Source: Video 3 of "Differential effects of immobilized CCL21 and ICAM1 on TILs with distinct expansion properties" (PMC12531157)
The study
The authors expand tumor-infiltrating lymphocytes (TILs) from patients' tumors for 14 days with IL-2, anti-CD3 and irradiated feeder cells, on plain dishes or on dishes coated with CCL21 and ICAM1 (a "synthetic immune niche", SIN), and compare the resulting cells.

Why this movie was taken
It is one condition of a co-culture assay. Human melanoma cells labelled with CFSE (green) adhered for 4 h; then TILs from the same tumor (T443, classed as low-expanding), cultured for 14 days on SIN-coated dishes, were added at 3 TILs per melanoma cell. TILs have no stated fluorescent label and are seen in oblique illumination (grey). Propidium iodide (red/orange) marks dead cells of either type. Companion movies show targets alone and TILs from uncoated dishes. Single panel, 20x objective. Methods state images every 5 min for 48 h, elsewhere a 72-h assay; no clock is printed, so the time span is unsure. Scale bar 50 µm.

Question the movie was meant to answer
What happens to the melanoma cells and the TILs over time when they are cultured together?

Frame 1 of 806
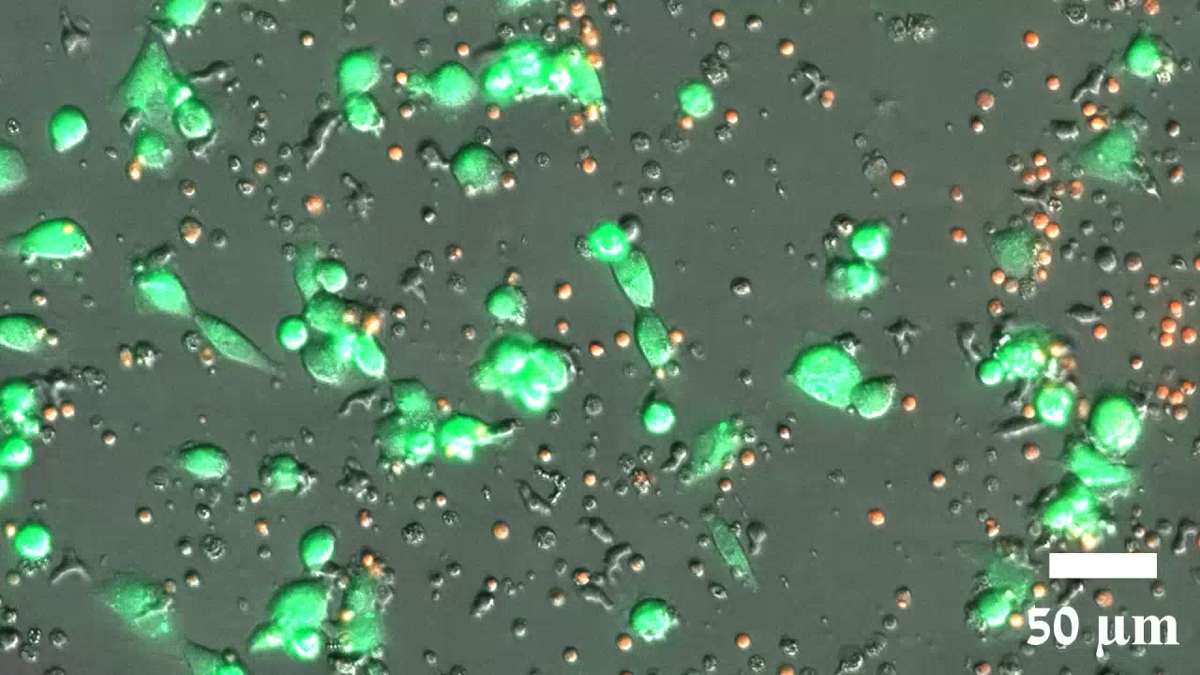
Two cell populations from one patient's tumor share this dish: adherent melanoma cells, whose proteins are tagged with CFSE, and unlabelled TILs expanded on CCL21 and ICAM1. In general, a cytotoxic T cell crawls until its receptor recognises a tumor peptide on MHC, grips the target through LFA-1 and ICAM1, and delivers perforin and granzymes, or engages death receptors such as Fas. Propidium iodide enters only once a membrane fails, so it reports late death, not the first hit. The experiment asks whether these TILs, from a low-expanding culture, can find and destroy their own tumor's cells, and how well they survive themselves.

At the start the melanoma cells are largely intact: they retain CFSE and their bodies exclude propidium iodide. Some are spread or spindle-shaped and so well attached; others are round, singly or in clumps, which could mean incomplete spreading, mitosis or early stress. Many TILs are elongated and bent, the polarised shape typical of crawling T cells, and several already touch melanoma cells, though contact alone does not show recognition. Most propidium iodide-positive bodies are small, round and often away from targets, so they are probably TILs that died during culture or handling, a baseline of death that precedes any visible killing.

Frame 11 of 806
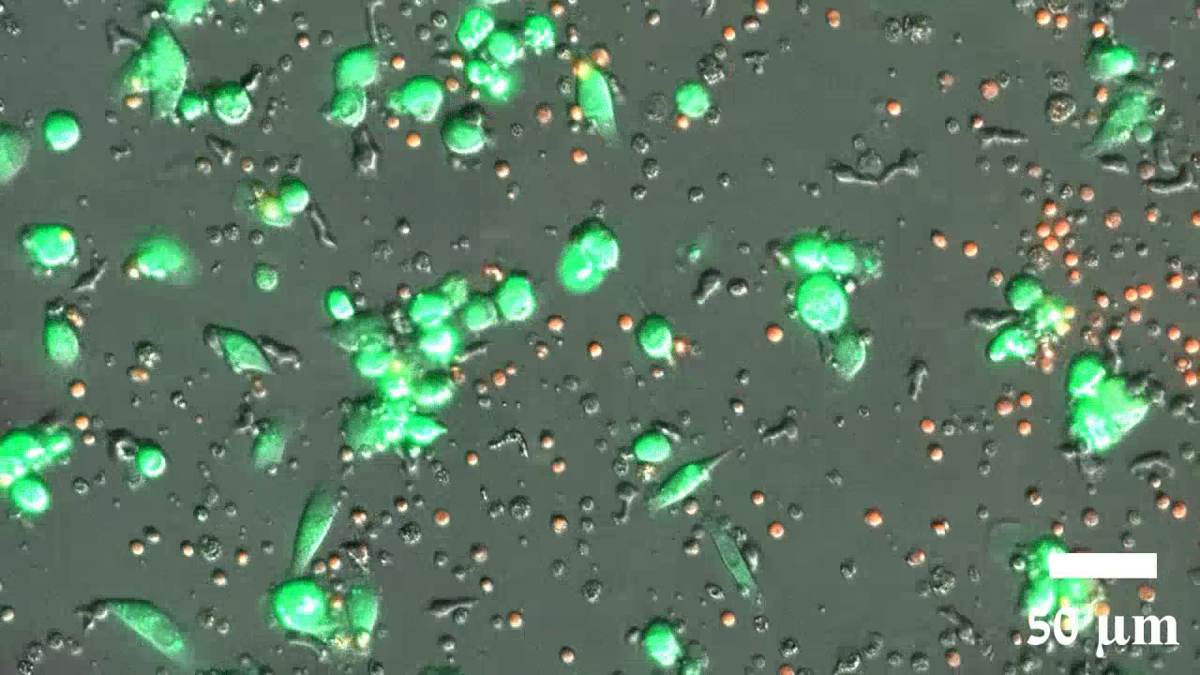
Both populations are on the move, and the melanoma cells are rearranging faster than they are dying. At 5 min per image this interval is about 50 min. TILs occupy new positions in almost every image and stay elongated, as expected of actomyosin-driven crawling, and several gather along the edges of melanoma clusters, probably probing for antigen.

Three neighbouring melanoma groups have pulled together into one large clump, and near the scale bar a round cell has joined a pair. In the central chain, the upper cells draw into one compact, rounded mass by about frame 4, leaving a thin strand to the lower cell, which then separates. In the companion movie, the same tumor's cells without TILs stay mostly spread and separate over this interval, so cortical contraction and cell–cell adhesion alone do not readily explain the gathering. TIL tugging or early injury probably adds to it, though each condition is a single field.

Most melanoma bodies still exclude propidium iodide. The few spots where it overlaps CFSE could be dead TILs stuck to targets, so no kill is certain yet.

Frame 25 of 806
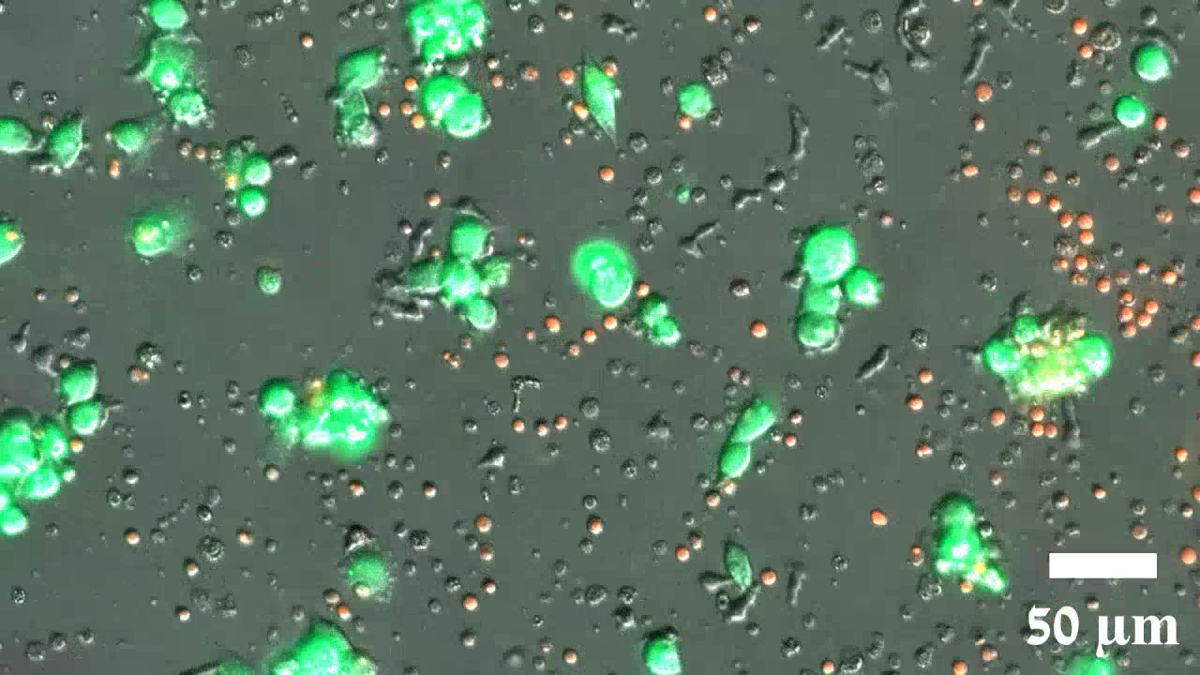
The melanoma cells are losing their spread form and sorting into compact aggregates, still without a certain death. The large clump stretches into a chain and parts between about frames 16 and 20, so its cell–cell adhesion was weak or was overcome by pulling. The lower part then tightens and takes in a neighbour that had been spindle-shaped with TILs alongside. That cell rounded by frame 16, and other spindles shorten or retract too. Cells from this tumor cultured alone keep their spindle and flat shapes over the same period, so TILs, or something that came with them, probably drive the loss of grip; rounding alone is not death, and most rounded cells still exclude propidium iodide.

Elongated TILs line one side of the upper fragment by the end, consistent with sustained engagement rather than brief probing.

Beside the patch of dead small cells, two melanoma groups converge and fuse into one by frame 25. From about frame 20, propidium iodide overlaps CFSE more broadly there than as single spots. The group has just moved into dead small cells, so swept-in corpses are the simplest source, and failed melanoma membranes remain only possible.

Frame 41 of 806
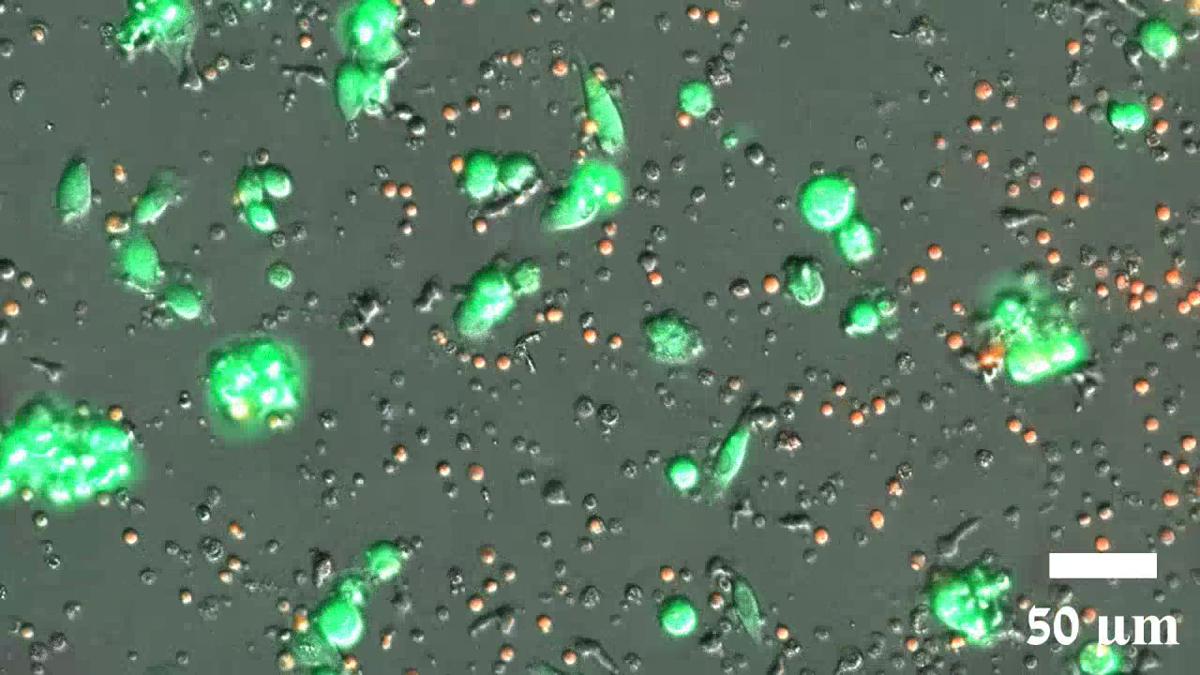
The melanoma aggregates are both breaking apart and compacting, while most of their cells stay membrane-intact. The central group, flanked by TILs, stretches into a chain by frame 28 and divides by frame 33. Its upper two cells look ragged around frames 33–36, but what is probably the same pair is smooth, rounded and free of propidium iodide by frame 41, with a long TIL pressed alongside. That roughness was therefore probably reversible blebbing or TILs covering the surface, not death. The four-cell group also splits into pairs. Melanoma motility and weak junctions could explain both, perhaps helped by crawling TILs.

Several single cells elongate again, so the loss of spread form is not one-way. Meanwhile the large clump absorbs a neighbour and rounds up, as if cell–cell adhesion for the moment exceeds its grip on the dish.

In the aggregate beside the dead cells, the broad propidium iodide overlap partly disperses, with small positive bodies at its edge. Dead melanoma nuclei would normally retain the dye, so carried dead TILs are the likelier source.

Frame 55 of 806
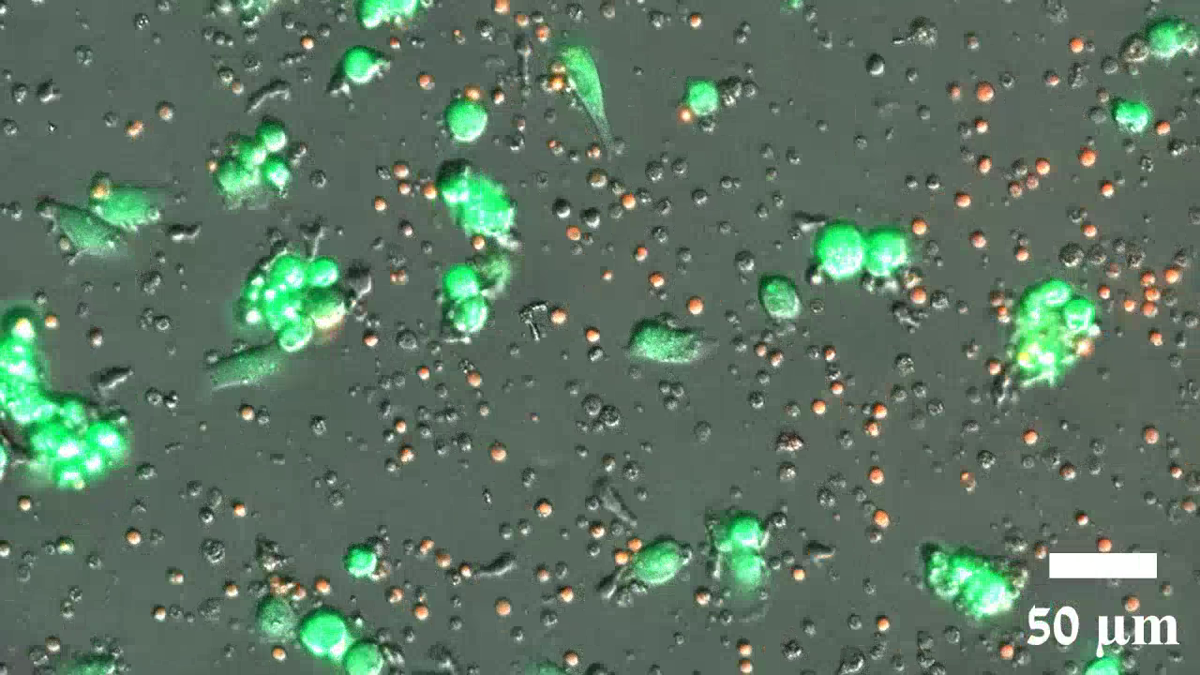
The melanoma cells keep trading neighbours, and compaction proves reversible. The three central groups link into one chain by frame 46, then separate by frame 53 into a lone round cell and smaller clusters, with TILs at several edges. Partners exchanged within about an hour suggest weak junctions between motile cells, though TILs could help pull them apart.

The aggregate that had rounded up loosens into distinct, bulging cells after taking in neighbours, and a flat, spindle-shaped cell extends from its edge by frame 53, so cohesion and grip on the dish are closely balanced. Elsewhere, single cells also flatten, so many targets still have working adhesion and cytoskeleton.

At that aggregate's margin, propidium iodide goes from small spots to overlapping a cell-sized, CFSE-dim body beside a TIL in frame 55. This is a candidate melanoma death, but an overlying dead TIL could look similar; the dye must persist in that cell. Most targets still exclude it.

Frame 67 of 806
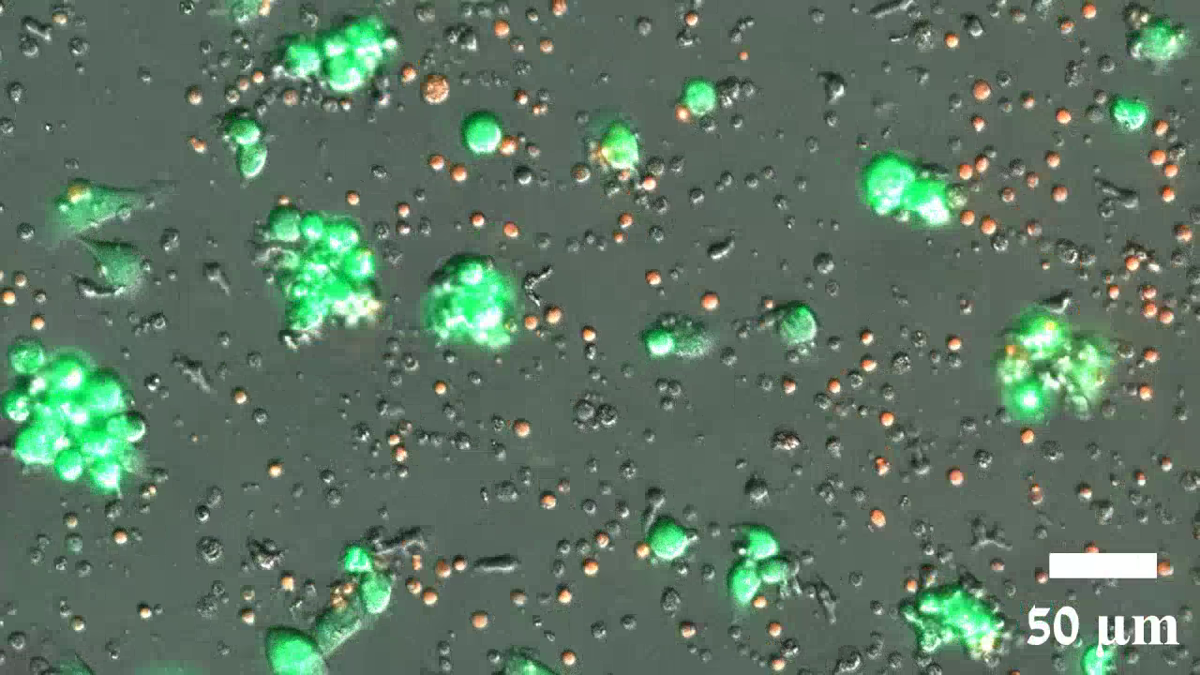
The melanoma cells keep gathering into larger aggregates, while the evidence for target death gets stronger at a few sites. The two central groups meet and part repeatedly, then merge into one rounded mass by frame 67. The neighbouring aggregate draws in its spindle-shaped cell, as expected when contraction and cell–cell adhesion overcome grip on the dish.

At that aggregate's margin, the CFSE-dim, propidium iodide-overlapping body is still cell-sized at frame 57, then gives way to pale, granular material with scattered dye. This looks like a melanoma cell losing its membrane and breaking up, though dead TILs could contribute; a TIL as the cause remains a guess.

The upper spindle cell rounds between frames 59 and 61, within about 10 min. Dye-positive bodies already touched it, so their overlap does not prove its death.

The aggregate beside the dead cells opens, then regathers with dimmer CFSE and granular cells or debris among its targets, consistent with TIL infiltration and leaking melanoma cells. Most targets elsewhere still exclude the dye.

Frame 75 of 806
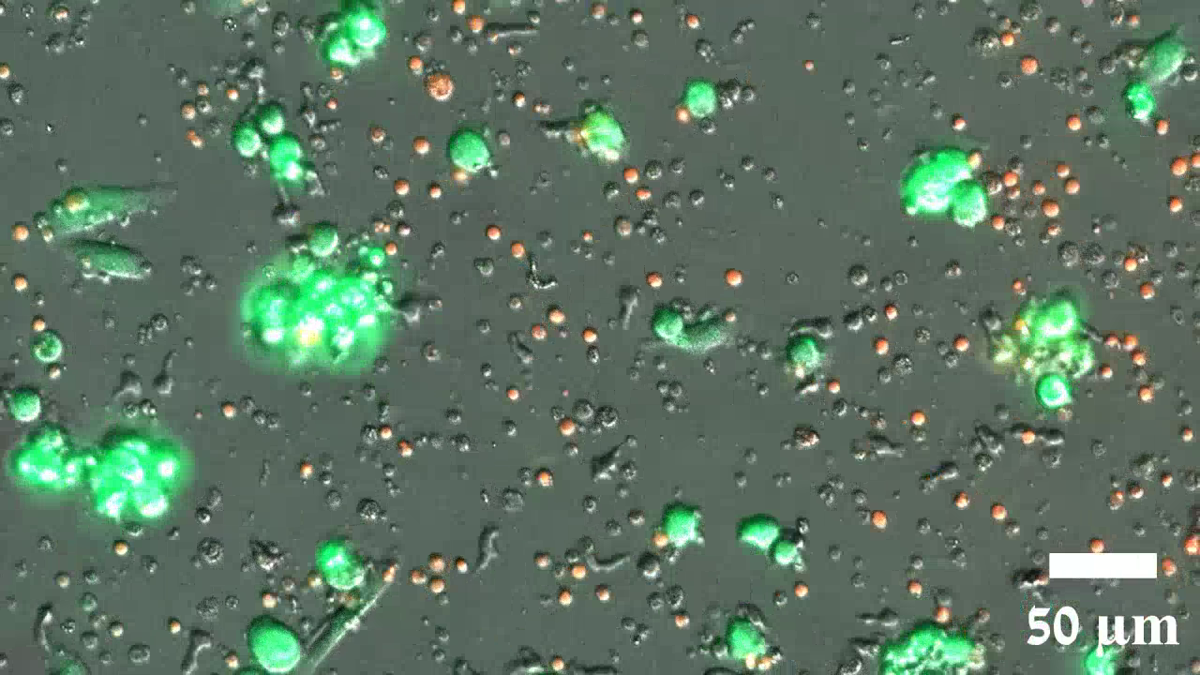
The melanoma cells still gather faster than they visibly die. The aggregate with the marginal breakdown links to the central mass by frame 68, and by frame 72 they form one large, rounded body whose defocused halo suggests it has piled up in depth. This fits cell–cell adhesion and cortical contraction outweighing grip on the dish. A propidium iodide-positive body at its margin is carried in and persists to frame 75, so dead material is being incorporated, though whether it is melanoma or TIL is unclear.

Cohesion still has limits: the far-left aggregate thins into two masses joined by a narrow bridge, and the three-cell group sheds a member.

Single cells keep remodelling. One round cell is flat and elongated in frame 72 but round again by frame 75, while a fan-shaped cell retracts into a smooth spindle, so their cytoskeletons still work.

Beside the dead cells, an intact round cell protrudes from granular, dye-speckled material, suggesting patchy rather than wholesale death. TILs keep contacting targets, but no kill can be assigned to one.

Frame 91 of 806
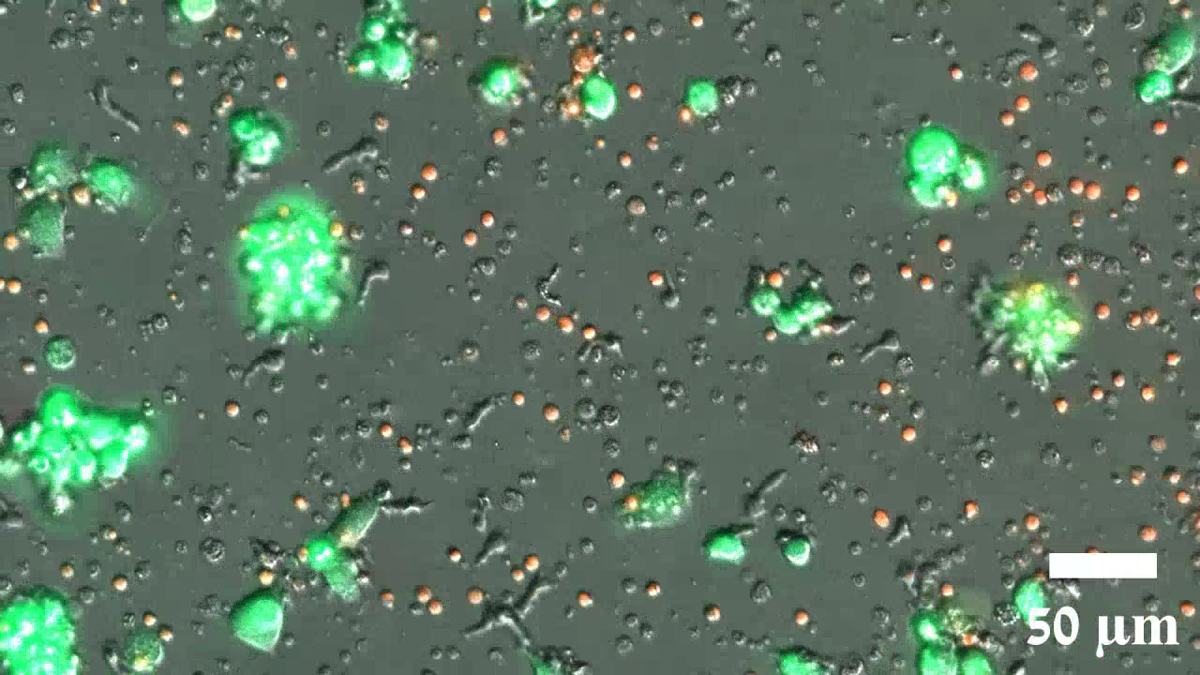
The TILs now engage one melanoma aggregate from many sides, the strongest sign of a concerted attack so far. Beside the dead cells, the aggregate takes in its protruding round cell by about frame 80, then shows diffuse propidium iodide overlap through frame 86. By frame 91 it is compact, with elongated TILs arranged around it like spokes. Membrane failure in some melanoma cells is possible, perhaps through perforin and granzymes, but dead TILs embedded or out of focus there could give the same diffuse signal.

Elsewhere most targets exclude the dye. The large central mass stays cohesive while it reshapes, and its propidium iodide patch disappears from view, probably buried or displaced. The far-left masses part and reconnect, ending as one irregular cluster.

The upper-left spindle cell shortens by frame 80 and its neighbour by frame 86, yet the dye stays in small bodies beside them, favouring attached dead TILs over melanoma death. The long thin cell near the bottom retracts by frame 83, while a nearby cell is elongated at frame 91, so shape loss still does not equal killing.

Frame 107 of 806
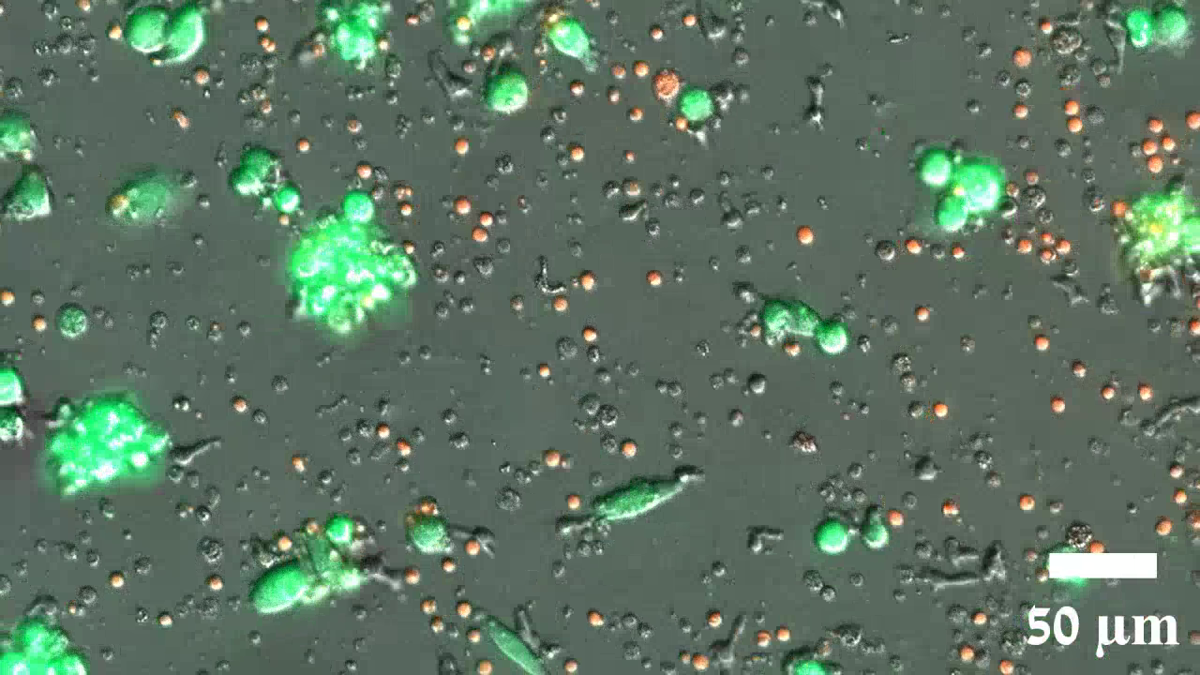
The TILs stay massed on the aggregate beside the dead cells for about 80 min, so this is sustained engagement rather than passing contact. Their fringe of elongated cells shifts from one flank toward its underside by frame 99, while the aggregate moves and meets another melanoma body by frame 104. Propidium iodide now resolves into small, TIL-sized spots plus a brighter patch at frames 102–104, not whole-target staining. Dead TILs carried inside therefore explain much of the signal, and melanoma membrane failure there remains only possible.

Other melanoma cells remain robust. The ragged cell low in the field stretches into a long spindle with probable TILs at its ends by frame 102, excluding the dye. The large central mass changes from a rounded body to distinct bulging cells and gains a round neighbour, while the far-left cluster loosens, then compacts.

Near the top, a granular, dye-positive body larger than most dead TILs lacks visible CFSE; it could be a dead melanoma cell that leaked its label, or an enlarged TIL.

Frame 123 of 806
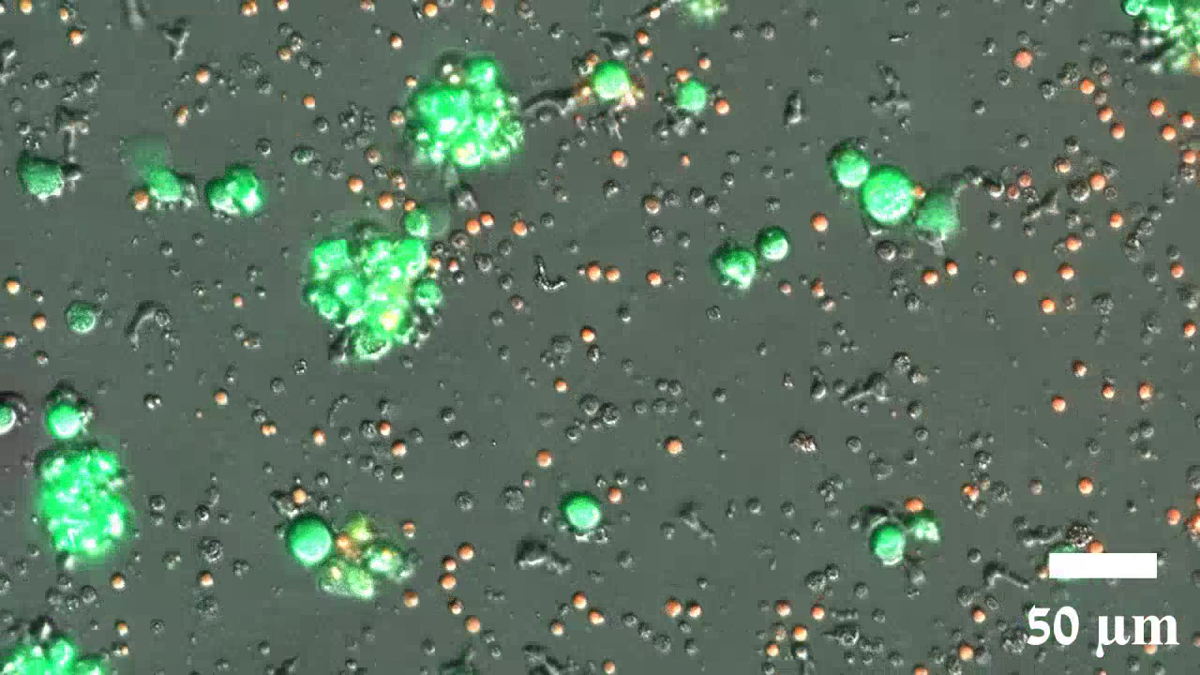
The melanoma cells keep condensing into fewer, larger aggregates, and TILs crowd the new contacts. Near the top, separate groups join by frame 112, and the ragged mass tightens by frame 118 as it approaches the central aggregate. That central mass stays round until the last few images, then opens into distinct cells with probable TILs along its lower edge. Its propidium iodide patches shift about, so attached dead TILs remain as likely as target death.

The TIL-fringed aggregate beside the dead cells shifts tens of micrometres between frames 115 and 118 and meets the pair above, while nearby dead cells hardly move. It must be loosely anchored; crawling TILs may be carrying it.

The stretched spindle rounds within about 15 min but retains CFSE and excludes the dye at frame 123, so retraction was not death. The clearest contrast is low in the field: one elongated cell becomes a smooth, intact sphere, while its dim neighbours break into granular, dye-speckled bodies, making melanoma death probable there, cause unproven.

